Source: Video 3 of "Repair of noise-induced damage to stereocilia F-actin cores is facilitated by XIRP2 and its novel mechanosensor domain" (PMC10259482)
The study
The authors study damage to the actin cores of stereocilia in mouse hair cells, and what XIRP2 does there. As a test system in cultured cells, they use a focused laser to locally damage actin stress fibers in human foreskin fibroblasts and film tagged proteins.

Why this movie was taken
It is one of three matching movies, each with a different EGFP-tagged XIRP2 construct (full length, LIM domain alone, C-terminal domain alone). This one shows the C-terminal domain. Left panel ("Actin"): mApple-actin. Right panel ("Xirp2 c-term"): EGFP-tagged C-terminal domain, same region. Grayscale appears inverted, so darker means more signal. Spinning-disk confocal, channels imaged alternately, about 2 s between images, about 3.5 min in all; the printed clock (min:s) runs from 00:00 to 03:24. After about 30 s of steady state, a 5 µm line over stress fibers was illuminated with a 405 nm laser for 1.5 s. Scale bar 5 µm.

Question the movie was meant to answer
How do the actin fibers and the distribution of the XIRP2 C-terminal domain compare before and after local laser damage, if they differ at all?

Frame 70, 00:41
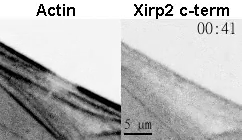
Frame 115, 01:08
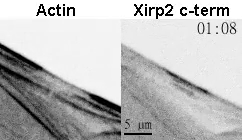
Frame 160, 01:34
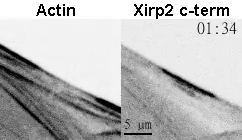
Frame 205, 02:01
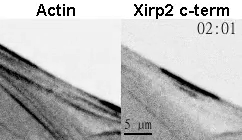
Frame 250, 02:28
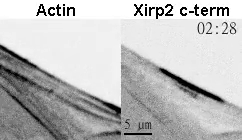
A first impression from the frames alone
The damaged cable lengthens like a drawn neck: the strand grows far beyond the irradiated width without losing actin signal. Seen: the first gap is about 2 µm wide, yet the strand and its domain streak reach about 13 µm. The strand's faint actin does not thin out and even darkens slightly, and the junctions with the thick cable stay fairly sharp while the one near the thick segment travels. Established: actin filaments cannot stretch severalfold. Inference: material must be fed in, by filaments sliding out of the thick cable (a travelling neck), by polymerisation, or by cortex taking over. If drawn out, most of the domain-binding actin was never directly hit by the laser.

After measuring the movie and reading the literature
Cut actin cable's gap stretches while refilling
In one filmed fibroblast, the thin bridge left between the retreating ends of a laser-cut actin cable grew about five-fold; roughly half of its later growth was stretching inside the bridge, while actin signal built up, so it was not simply pulled out of the cable ends.

Cutting the edge cable of this one fibroblast leaves a faint bridge between two thick ends. The first reader proposed that it is drawn out of the cable like a neck.

What could not be tested comes first. There are no marked stripes, inhibitors or unsaturated images, so where the added actin comes from is unknown, and the fastest phase (images 17-28) has too little texture to follow.

The lengthening is real: 2.5 µm just after the cut, about 12 µm at image 60, 14 µm at image 96, with a 13 µm CTD streak. Both ends travel. The junctions are sharp only early; on the right the transition widens from 4 to 41 px. The bridge does not lose actin signal, rising from about 62 to 91, but cytoplasm a micrometre deeper rises from 62 to 89. Much of the darkening is therefore recovery of a bleached region; only a weak edge peak belongs to the bridge.

Natural texture can stand in for stripes. Inside the bridge it spreads smoothly in both channels. I simulated bridges with the measured end positions. Pure feeding from the ends gives an apparent interior stretch of 0.10-0.19 of junction separation; uniform stretch gives 1.03-1.20. The movie gives 0.20-1.22 in six intervals and two channels: all 12 above the end-feeding runs, one narrowly, and 10 of 12 below uniform stretch. So roughly half or more of the later lengthening is internal, and the rest lies near the ends. Signal between two tracers doubles as they separate. The left cable contracts along its length, more in its last segment, which leaves room for some drawing out.

Of two other movies, one repeats the long gap. In Video 1 the bridge regains 80% of its actin when full-length XIRP2, which marked the cable, is at 25%. This disfavours unspooled cable, unless XIRP2 leaves tensed filaments. But actin motion there is nearly flat inside and concentrated near the junction, which counts against distributed stretch as a general rule. Video 2 makes no long bridge.

So 'material must be added' is supported, with its source unknown; a drawn neck as sole mechanism is not, though it may contribute. I put the mixed account at about 60%; uncovered cortex is the main rival.

The source paper draws the thinned bridge and marks retraction (Fig. 7), without length or internal motion in what I read. Strain sites that thin, lengthen and regain actin are known (PMC3749209), as is recovery from the core (PMC11118565). What remains is a long, measured example in one cell.

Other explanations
1. Drawn neck, filaments sliding out of the thick cable (first reader's headline). As sole mechanism about 10%; as a substantial contribution to the near-end part about 50%. For: near-end lengthening, growing right taper, extra shortening of the last cable segment, Video 1 actin flow. Against: the interior spreads beyond the end-feeding simulation in 12 of 12 interval-channel measurements. In Video 1 (1 movie), strand actin is back to 179/225 (80%) at t=40 while full-length XIRP2, which marked the cable, is 50/199 (25%); at t=50, 204/225 and 65/199. That argues against unspooled labelled cable, but XIRP2 later reaches 142/199, and it may simply leave tensed filaments, so the test is not decisive.

2. Cable ends sliding past pre-existing cortex. About 25%. For: strand actin hardly differs from neighbouring cytoplasm; in Video 1 deeper texture appears slower than the cable end (visual only). Against: a sharply bounded CTD streak fills the gap and its texture stretches.

3. Bleach recovery and display scaling only. Explains part of the darkening, not the motion. Under 5%.

4. Drift or focus. Pre-cut actin-texture drift under 1 px over 12 images. Rejected. Leakage of the moving junction edges into the flow estimate: measured with the static simulation, 0.10-0.19, too small.

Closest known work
Nearest: PMC3749209 (opened, passages). Stress-fibre strain sites thin over 2-5 µm and lengthen rapidly, followed by flanking fiducial marks, then regain actin; some slowly pull apart. Same: lengthening, thinning, actin recovery. Differs: spontaneous, shorter. Left as new: the length of about 13 µm and the internal velocity profile, in one cell.

PMC11118565 (opened, passages): actin recovery usually includes the core of the site through nucleation, rarely only both edges. Same: new actin in the bridge. Differs: detailed analysis used sites of stable length.

PMC5477492 (opened, passages): severing lets the rest of the fibre contract within seconds; zyxin and stress-fibre elasticity.

Not opened, abstracts only: PMC4559901 (severed-fibre viscoelastic retraction); PMC12157626 (Prickle2 LIM region binds stressed actin, full length does not). PMC10259482 is the source.

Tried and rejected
Actin balance between cable and strand: clipped pixels. Flow during t=17-25: low correlation and the channels disagree. Right-cable texture: saturated. Left-cable tracks starting at x=36, 39, 45, 52 failed the forward-backward check by 4-14 px and others (10 at mid depth, 17 and 41 at the edge) by 4-6 px; not used. Two synthetic tests differ: a check underestimated the central slope, a check, which includes thick moving ends, overestimated full stretch by 3-20%; a check is used. Video 1 gap after t=25: edge fit broke in upper rows; its late flow (images 38-60) is weak and irregular. Video 2 line profile showed no long, clean gap.

